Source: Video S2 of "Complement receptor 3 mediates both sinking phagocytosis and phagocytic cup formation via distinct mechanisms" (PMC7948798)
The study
The authors isolate resident peritoneal macrophages from wild-type or knockout mice, keep them overnight on fibronectin-coated channel slides, present them with human red blood cells coated with antibody and/or complement, and film single encounters by spinning disk confocal microscopy at 37 °C.

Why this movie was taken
It is part of the basic description of how wild-type macrophages respond to IgG-coated targets, here with an unpolarized (spherical) macrophage rather than a spread one. The macrophage is green (Alexa Fluor 488 anti-F4/80 antibody, a surface marker). The human red blood cell is red (CellMask Orange, a plasma membrane stain that can photobleach) and is coated with mouse anti-human CD235a IgG2b. There is one panel; each image is an extended-focus view made from a z-stack. There are 38 time points, 15 s apart, about 9 min in all; the file repeats frames. Field 30 × 30 µm; no printed clock or scale bar.

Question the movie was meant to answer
How does a spherical macrophage interact with an IgG-coated red blood cell, and how do the shapes and positions of both cells change over time?

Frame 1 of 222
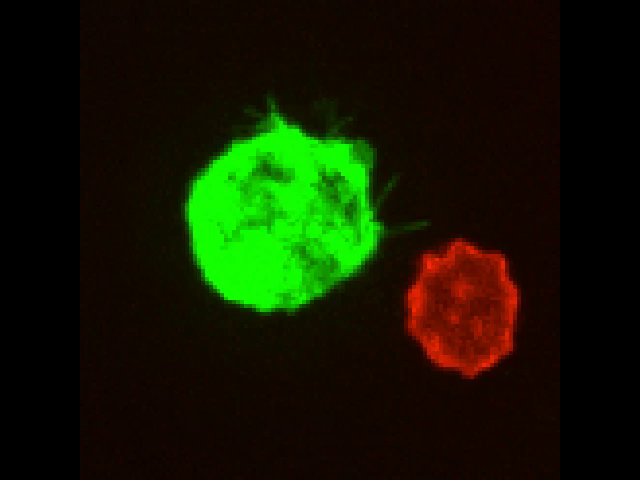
A resident peritoneal macrophage is sharing its surroundings with a target it has not yet visibly engaged, a human red blood cell opsonized with IgG2b against CD235a (glycophorin A). In other work, Fcγ receptors on the macrophage bind the Fc tails of such antibodies, cluster, and signal through ITAM motifs, Src-family kinases and Syk. Actin then pushes membrane around the target as a phagocytic cup, which closes into a phagosome. The red cell has no motility of its own, so the macrophage must make or hold the contact, and the target's soft membrane can deform under the forces applied to it. The experiment asks how a rounded macrophage, without a spread leading edge, manages this.

At present the macrophage is compact, about 12 µm across, with F4/80 over its surface. Several thin, filopodium-like protrusions extend from it; one, about 3 µm long, reaches toward the red cell but ends short of it in this projection. Such protrusions could be sampling the surroundings, though nothing here shows that they sense the target. The red cell, outlined by its membrane dye, is about 7 by 8 µm, with a slightly scalloped, probably mildly crenated edge. A gap of a few micrometres separates the cell bodies, and no cup is visible.

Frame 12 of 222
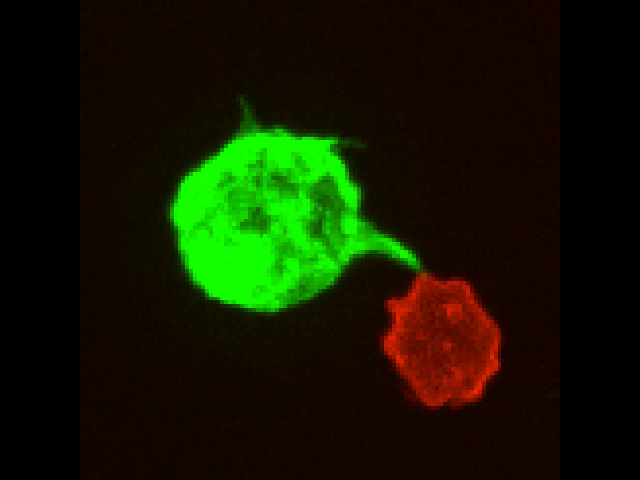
The macrophage has made its first apparent contact by sending out a single tapered protrusion, while its body stays round. About 15 s in, the flank facing the red cell has only a short pointed bulge beside the thin filopodium; by about 30 s, an arm roughly 5 µm long, broad-based and rich in F4/80, ends at the red cell's edge. Extension this quick and local probably reflects a burst of actin assembly, although a filopodium could have caught the target between time points and then been thickened or stretched.

The red cell was already drifting before contact, and it has ended up no closer to the macrophage body, so there is no sign of pulling yet. Its margin is slightly peaked where the tip meets it, which could mean adhesion and tension or simply one of its existing scallops. Fcγ receptor binding to IgG at the tip is likely, but this movie does not label it. No cup is visible.

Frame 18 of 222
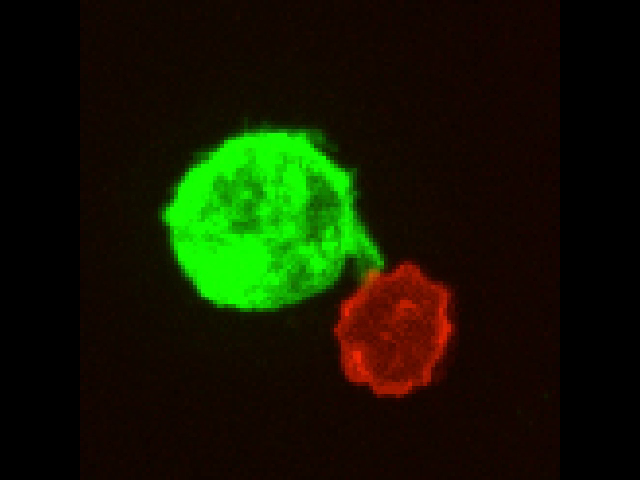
The macrophage now appears to be hauling the red cell in. Within one 15 s step, the arm has shortened from about 5 to 3 µm while keeping contact, and the red cell has moved about 3 µm, narrowing the gap between the cell bodies. The macrophage body hardly shifts, so retraction of a bound arm fits best, probably through rearward actin flow, perhaps with myosin. The implied speed, about 0.2 µm/s, is within the range measured for retracting macrophage filopodia in other work. The red cell's path is partly sideways to the arm, so swinging or drift probably contributes.

The contact has also widened: a fainter F4/80-bearing flap lies beside the arm and overlaps the red cell's membrane dye. This could be an early adhesive patch, red cell membrane drawn toward the macrophage, or overlap in depth within the projection. The red cell looks rounder, through turning or deformation. The macrophage's long filopodia elsewhere have mostly retracted or folded away. No cup encloses the target yet.

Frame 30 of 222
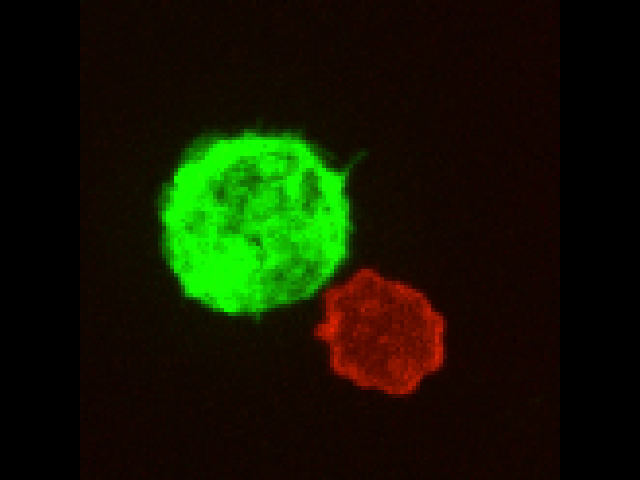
The macrophage has taken its capture arm back into the cell body, and the red cell now lies directly against its flank, so a tether has given way to close surface apposition. Within the first 15 s the arm collapses to a low bulge facing the target, and by the next time point that flank is smooth and round. The arm's membrane and cortex were probably reabsorbed as its actin disassembled or flowed rearward.

The red cell's near edge closes the remaining gap of just under 1 µm, much less than the arm shortened, and the cell centres end barely closer, so the arm partly merged into the bulge or let go rather than reeling in the target. The red cell turns as it settles, and may also flex. That it stays at the flank fits adhesion through IgG and Fcγ receptors, but brief proximity would look similar. The earlier flap and overlapping signal have gone, so that patch did not grow into a cup. A new filopodium of about 2 µm points away from the target, and no engulfment is visible.

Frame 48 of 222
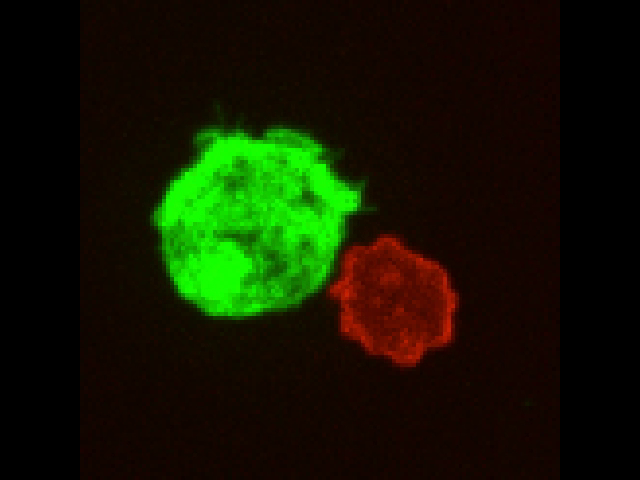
The macrophage has moved from a quiet, smooth surface to renewed protrusion, while the red cell is only loosely restrained. A gap of about 0.5 µm opens 15 s into the interval and then closes. Over the last 30 s the red cell shifts by about 2 µm, mostly along the macrophage's flank, while the cell centres come roughly 1 µm closer, about half of which closes that gap. It rocks by some 20° either way but shows little net rotation. It therefore slides or swings with a modest inward component, and no visible arm accounts for the approach. A few weak or unseen tethers, or simple drift, would fit as well as firm Fcγ receptor adhesion.

Near the red cell, the macrophage builds a blunt, F4/80-rich projection about 1 µm long, tipped with fine filopodia, that still falls short of the target. Local Fcγ receptor signalling could have triggered this actin-driven growth, but ruffles and filopodia also arise on the side away from the red cell, suggesting broader membrane activity. No cup has formed.

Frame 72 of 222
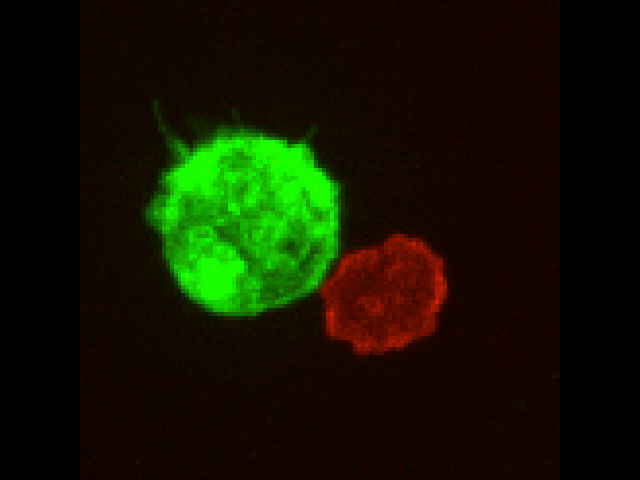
The macrophage abandons its protrusion beside the red cell and still makes no cup, so early contact has not yet committed it to engulfment. The blunt F4/80-rich projection lasts about 15 s, then is absorbed over the next 15 to 30 s, leaving that flank smooth. Meanwhile, a pointed flap about 2 µm long rises on the opposite side and shrinks again, while filopodia turn over away from the target. This weakens the idea that local Fcγ receptor signalling drove the earlier projection: short-lived actin protrusions are arising around the cell, without a visible bias toward IgG.

The red cell stays beside the macrophage for the full minute, then in the last 15 s shifts about 1 µm and changes outline, bringing a corner against the flank. It probably turned or flexed. The cell centres end roughly 0.5 µm closer, which could reflect a small adhesive contact, perhaps through Fcγ receptors, or drift. With no visible arm, active pulling cannot be inferred.

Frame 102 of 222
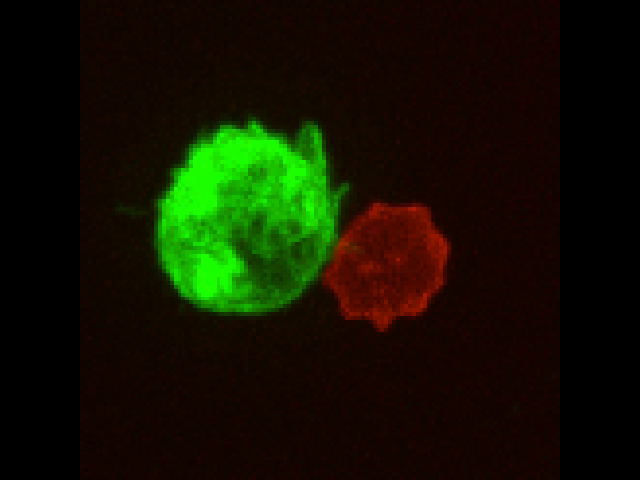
The macrophage keeps hold of the red cell through fine membrane tethers, then recovers it. Over roughly 75 s, the red cell first sits against the flank, then moves nearly 3 µm away in one step, opening a gap of about 2.5 µm. This exposes two thin F4/80-bearing strands that spread from one base on the flank and span the gap. By the next time point the gap has halved, and a broader conical protrusion, about 1 to 1.5 µm long, points at the target. That cone then meets a peak in the red cell margin and shortens, and the two cells end in close apposition.

Strands that survive separation and are followed by return support the unseen tethers suggested earlier and make simple drift less likely. Fcγ receptors binding IgG probably anchor them, with actin assembly thickening their base and rearward flow shortening them, although drift may have aided the return. Faint F4/80 signal over the red cell fits a filopodium lying on its surface, or possibly transferred membrane. A flap of about 2 µm rises nearby without touching the target, and there is still no cup.

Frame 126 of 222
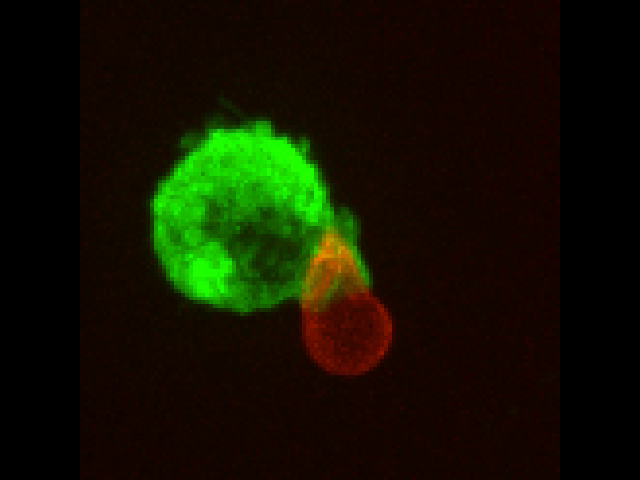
The macrophage has at last committed to engulfment: after some 4.5 minutes of loose contact, a cup forms and squeezes the red cell within about 30 s. For the first 15 s little changes. The red cell then turns or flattens against the flank, which would bring more IgG within reach of Fcγ receptors. Next, a small F4/80-rich flap grasps one edge and draws it into a neck, the first cup in this movie. One time point later, an F4/80-bearing sleeve surrounds or overlaps roughly half the target.

The gripped part is now a cone about 5 µm long, its apex staying near the first grip while the free part swings around the macrophage. That free part has become a smooth sphere about 5.5 µm across without scallops, as expected if constriction forces haemoglobin outward and raises membrane tension. Clustered Fcγ receptors probably drive actin assembly in the cup, perhaps with myosin contraction. Overlap in depth alone would not reshape the target. Engulfment is incomplete, and pinching off a fragment remains possible.

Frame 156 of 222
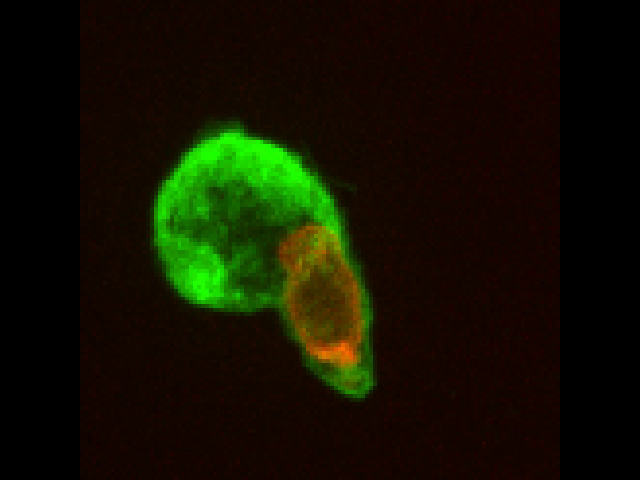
The macrophage carries the committed cup through to apparently full enclosure, then starts drawing its target inward. Over about 45 s the F4/80-rich sleeve advances along the red cell at about 0.13 µm/s on average, slowing from nearly 0.2 to about 0.1 µm/s as the naked sphere shrinks to a small cap and is then covered. A steady, sharp rim fits zipper-like engagement of Fcγ receptors with IgG, driven by actin assembly. The squeezed red cell lengthens to about 11 µm, suggesting that the cup is also constricting it. In other work on antibody-coated soft beads, branched-actin protrusions at the rim produce much of this squeeze, and myosin II adds force late, during closure (PMC8585483).

During the next 30 s, the distal end of the red cell withdraws about 2 µm from the sleeve tip and its membrane gathers into a dense fold. A rounded lobe meanwhile swells into the macrophage beyond a narrow waist. Probably contraction behind the target forces haemoglobin and membrane through the neck. Faint dye in the sleeve tip may be a stranded membrane fragment, but loss of half the red cell by pinching now looks unlikely. This projection cannot confirm that the phagosome has sealed.

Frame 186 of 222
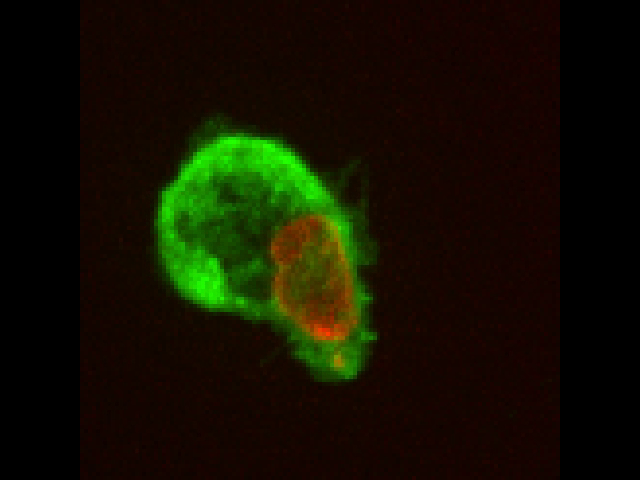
The macrophage shifts from closing the cup to settling its target inside, and the pace drops sharply. Over about 75 s the red cell's distal end moves roughly 1.7 µm further in, about 0.02 µm/s, some sixfold slower than the cup's average advance. The red cell becomes shorter and broader, and its waist opens on the outer side, leaving a notch on the inner side. This suggests that the constricting ring is relaxing, probably as cup actin disassembles, so haemoglobin and membrane can redistribute.

The macrophage's sleeve tip retracts about 1.3 µm and changes from a taut cone to a blunt, ruffled end with short spikes, while filopodia and thin flaps return on the cell body. The cortex is probably freed from gripping the target. Dye in the tip condenses into a spot apparently separate from the main red cell, which strengthens the case for a small nipped-off fragment, though a thin connecting strand could be missed. Phagosome sealing remains unproven.

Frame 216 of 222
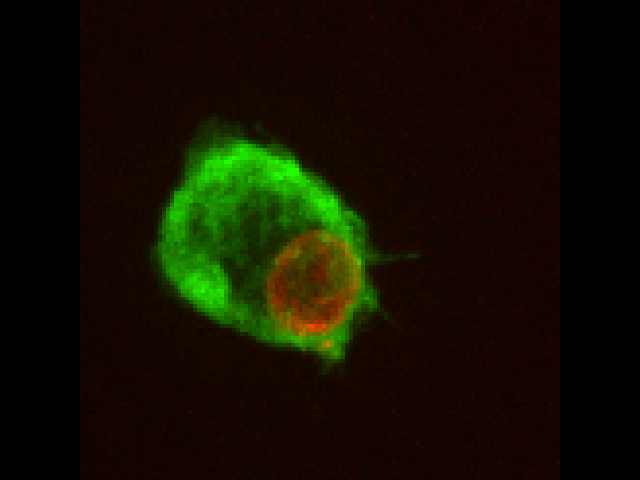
The macrophage now relaxes around an apparently internalised target, and the red cell rounds up. Most of this happens in the first 30–45 s: the notch from the former waist fills and the inner lobe merges with the rest, then change slows. The red cell goes from about 8 × 5 µm to 6.5 × 6 µm, as expected once cup actin and any contractile ring stop squeezing it. This size is roughly compatible with an intact human red cell's volume, so major loss looks unlikely, although depth is not visible. A dense patch at its outer end is probably gathered membrane.

The sleeve shrinks by about 1 µm to a small pointed remnant, and the macrophage outline fills out around its cargo. The dyed spot follows the tip inward yet stays distinct, still fitting a small nipped-off fragment. Filopodia, one about 3 µm long, extend from the cortex over the target, so that surface is protruding again. Phagosome sealing and maturation remain unmeasured.

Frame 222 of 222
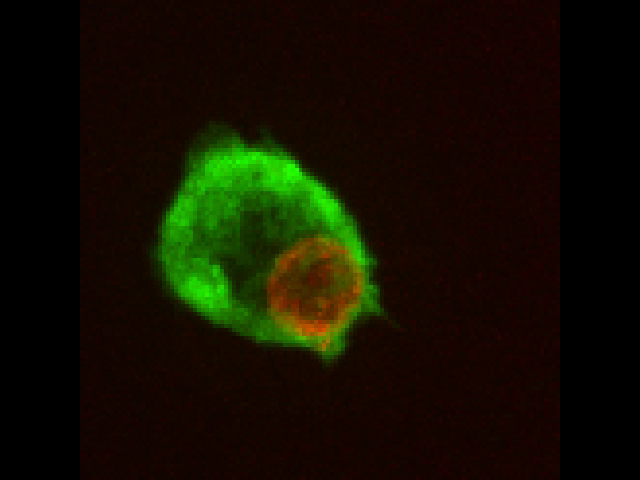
The macrophage is now in a slow, post-engulfment state: over this last 15 s the red cell keeps its near-round shape, about 6 µm across, and its place just under the cortex. The squeezing forces have therefore probably largely dissipated, with no sign yet of transport deeper into the cell.

The cell surface stays active. The 3 µm filopodium over the target disappears within one time point, by retracting or folding away, and the flap near its base flattens, while a neighbouring pointed protrusion persists. The sleeve remnant becomes blunter.

The dyed spot in that remnant now lies against the red cell, apparently joined by a short dyed streak. This weakens my nipped-off fragment reading: it may be a thin membrane tail, or a fragment overlapping the target in projection.

Overall, this spherical macrophage captured its target, nearly lost it while fine strands still spanned the gap, and recovered it before a late, fast, constricting cup took it in. Phagosome sealing remains unproven.

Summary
IgG on the red cell offers Fc tails that, from other work, macrophage Fcγ receptors bind, triggering actin-driven membrane advance around the target. In this movie, the round macrophage first bridged a gap of a few micrometres with a tapered arm (about 15–30 s) and apparently hauled the red cell closer as the arm shortened (by 45 s). By 75 s it had taken the arm back. For nearly four minutes it then kept only loose contact, raising short-lived projections. Around 3:30 two thin F4/80-bearing strands spanned a reopened gap of about 2.5 µm, and by 4:00 the cells had come back together. At about 5 min a flap gripped one edge of the red cell and became a cup, which covered the target by about 6 min. The cup squeezed the red cell into a cone and sphere, then an elongated, waisted body. From about 6:30 the squeezing eased, the sleeve shrank, and the red cell rounded up beneath the cortex by 9:15. Receptors, actin and myosin were not labelled, so their roles are inferred.

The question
This movie answers the question clearly for shape and position, and only partly for mechanism. The spherical macrophage captures the red cell with a thin arm, draws it to its flank, contacts it loosely, then engulfs it with a tight sleeve (frames 12–18, 30–102, 126–156). The macrophage body does not advance, drifting about 2 µm away over the first three minutes; the red cell makes the approach. The macrophage goes from round, to a body with a long sleeve, to a shape bulging around its cargo. The red cell goes from scalloped, to strongly deformed, to nearly round inside (frames 156–222). This is one encounter without an uncoated control, so it cannot show IgG dependence, and the projection cannot prove that the phagosome sealed. Another movie of the study shows Syk-deficient macrophages keeping contact with IgG-coated red cells for about 10 min without engulfing them, which fits a need for Syk between contact and cup.

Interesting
First, about 4.5 minutes of reversible contact preceded a cup that closed in roughly a minute. This suggests a threshold, perhaps of receptor clustering or contact area, since the red cell turned or flattened just beforehand. Tight ligand clustering does raise the chance that engulfment starts in other work (PMC8175083). I am confident of the delay, not its cause. Varying IgG density while imaging Syk and actin reporters would test this.

Second, the cup constricted the target severely, then relaxed. The deformation is clear; contractile force is probable, although membrane adhesion and zippering could contribute. With soft antibody-coated beads, branched-actin protrusions at the cup rim produce much of the squeeze and myosin II adds force late (PMC8585483). Imaging F-actin and myosin II, inhibiting myosin with a light-stable blebbistatin derivative, and using deformable beads to measure force would separate these here.

Third, faint dye left in the sleeve tip at about 6:30 condensed into a spot by about 7 min and ended beside the red cell. It could be a nipped-off fragment, as in trogocytosis, or a membrane tail. Another wild-type squeezing movie of the study also shows a small dyed bead at the far tip as the cup closes, so this may recur when the cup constricts. I am unsure which it is. Faster, higher-resolution volumes with a haemoglobin or cytosolic marker, plus an impermeant dye added outside to test sealing, could decide.

